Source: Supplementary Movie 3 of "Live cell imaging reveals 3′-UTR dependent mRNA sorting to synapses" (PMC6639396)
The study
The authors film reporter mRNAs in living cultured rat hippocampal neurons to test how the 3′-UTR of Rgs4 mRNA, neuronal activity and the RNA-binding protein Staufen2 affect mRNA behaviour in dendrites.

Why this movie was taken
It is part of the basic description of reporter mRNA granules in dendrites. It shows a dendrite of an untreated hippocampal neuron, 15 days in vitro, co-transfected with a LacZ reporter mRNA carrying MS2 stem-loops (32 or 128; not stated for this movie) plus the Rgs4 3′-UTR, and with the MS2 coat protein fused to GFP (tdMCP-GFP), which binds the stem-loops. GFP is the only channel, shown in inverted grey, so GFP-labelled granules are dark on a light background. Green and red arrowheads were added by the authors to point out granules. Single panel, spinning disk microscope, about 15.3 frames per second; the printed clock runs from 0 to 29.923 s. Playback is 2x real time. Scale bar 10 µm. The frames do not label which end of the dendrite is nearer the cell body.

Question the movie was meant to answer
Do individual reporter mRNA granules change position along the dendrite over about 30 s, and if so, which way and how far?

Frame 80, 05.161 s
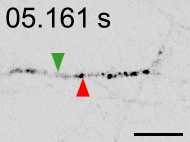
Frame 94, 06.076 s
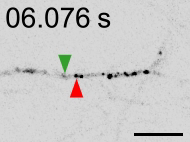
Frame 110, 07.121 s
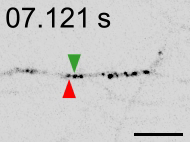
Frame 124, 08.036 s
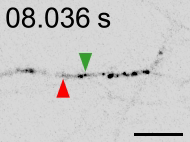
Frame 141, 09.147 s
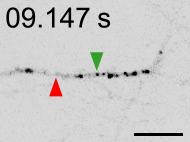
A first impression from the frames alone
The travellers appear to trade intensity as they meet, and the switch is tied to a place on the shaft. Seen: the granule moving toward the isolated cluster is intense beside the compact granule near 6 s, weaker by 7.1 s and a smear by 7.6-8.0 s. The oncoming granule is almost invisible at 5-6 s and intense at 6.8-7.1 s. Taken alone, this could be a bounce (both reverse and keep their intensity), RNA transfer, or passage. Also seen: both are weak on the same few micrometres of shaft and strong on the compact-granule side of roughly the same point, although they cross it in opposite directions. Inference: a fixed tilt or dip of the shaft out of focus explains this without a swap, and the speeds before and after (about 1.4 then 1.3 µm/s, and about 2.7 then 2.5 µm/s in the notes) favour passage. If so, some shaft segments that look empty may hold undetected granules. The authors' identities depend on this crossing.

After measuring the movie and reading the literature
Crossing RNA granules dim in one dendrite stretch
In one movie, two RNA granules moving in opposite directions along a nerve-cell branch seem to swap brightness as they meet, but each is dim on the same few micrometres and brighter on both sides of it, probably (not proven) because that stretch is out of focus.

No z-stack and no identity mark exist for this movie, so neither the cause of the dimming nor the granules' identities can be proved. The evidence is one crossing of two granules.

The appearance is real. Two mRNA granules meet about 6.8 s into the movie; the leftward one turns from dark to faint and the rightward one from faint to dark. The kymograph shows an X with both limbs pale on its left.

Both granules (2 of 2) are dim on the same roughly 4 µm and brighter on either side. The rightward granule's peak is 139, 103, then 37 as it enters the stretch, well before the meeting, and above 160 after it. The leftward one drops to 42, then climbs through 62, 81 and 111 before it reaches the next cluster. Stationary spots and the diffuse shaft are steady. The meeting happens at the edge of a dim stretch, and no exchange is needed.

The match is coarse. Curves correlate at 0.88 overall for peak but 0.64 for aperture sum, are offset by 0.4-0.8 µm, and do not agree in detail inside the dip or on the right. No third granule crosses the stretch. Neither Movie 6 nor Movie 8 shows a shared brightness map (0 of 2), and another granule here fades where the leftward traveller is later bright. I therefore claim the effect for this stretch and these two granules only.

Defocus is the likeliest cause, untested. Spots widen with more halo, but total signal falls 3-4 fold for about 25% core broadening, unlike Movie 6, where total signal is largely kept.

Pass or bounce? Speeds next to the crossing cannot tell: both approach at 1.44 µm/s and leave at 2.54 and 1.28, which weakens the first reader's argument. The rightward granule is lower by 0.6-0.8 px and 1.2-1.3 times brighter on both sides, which fits passage; direction-specific lanes could mimic this after a bounce, though two near-simultaneous reversals would be needed. I put passage at about 85%.

Fig. 1c plots what appears to be this event as crossing tracks; the passages and supplements I read do not discuss the dimming. KymoButler already names crossings and brief disappearances as a kymograph problem. Granules several-fold dimmer than these might be missed in such a stretch, but none was shown. I regard the trade as a probable imaging artefact of low interest.

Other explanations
1. Bounce (about 12%). The brightness map predicts the same picture for bounce and passage. Speeds next to the crossing do not discriminate: before it green +1.44±0.07, red -1.44±0.03 µm/s; after it green +2.54±0.04, red -1.28±0.04, so both pairings have identical speed changes. This goes against the first reader's speed argument; only the longer window (green 1.9-2.2 µm/s earlier) mildly favours passage. For passage: green runs below red on both sides (0.77 px [0.40-1.15] left, 0.57 px [0.46-0.68] right) and is brighter on both (1.21x [1.04-1.45], 1.27x [1.18-1.37]). Against that evidence: if lane and depth are set by direction of travel, a bounce gives the same offsets; the offset is below one pixel; right-side brightness is clipped. A bounce also needs two reversals within about 0.3 s.
2. RNA or label transfer at the meeting (about 3%). Green was bright before the dip and red recovers well away from the meeting, so a transfer is not needed. Red's later rise near x 27 could include pick-up from the cluster; not excluded.
3. Another local cause of the dip (about 25-30%): uneven illumination, overlying material, local quenching. Not separable from focus here. A thinner shaft alone would dim diffuse signal but not a granule.
4. Focus drift or bleaching in time: rejected by steady stationary spots and shaft signal.
5. Arrowhead overlay: coloured pixels masked; residual bleed would bias the lane offset the other way.

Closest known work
PMC6692109 KymoButler (opened, passages) is nearest: it states that in bidirectional kymographs particles cross, merge or disappear for a few frames, and adds a decision module for crossings. Same ambiguity; it does not, in those passages, test brightness against place. What is left is only this one example.
PMC6639396 (source, opened): same event plotted in Fig. 1c; dimming not discussed in what I read.
PMC5167257 AMTraK (opened, passages): equidistant peaks resolved by track angle; detects merging and splitting.
PMC10946522 β-actin and Arc mRNP transport (opened, passages): related dendritic mRNPs, z-stacks for FISH; no crossing or brightness analysis in the passages found.
PMC5746200 (abstract only): in dendrites microtubules of similar orientation form bundles; supports the caveat that lanes may follow direction.

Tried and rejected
Shared brightness map in Movies 6 and 8: not found. Fine-scale agreement of the two curves within the dip or on the right: not found. Speed continuity as proof of passage: not discriminating near the crossing. A third traveller through the dip as an independent test: none present. Time-dependent focus or bleaching: excluded. Shaft width as a focus gauge: inconclusive. Place as a strict rule for every granule: fails at the left edge. Automatic shaft path failed because of arrowheads; hand-set path used. First fitting script crashed; rerun in a check.

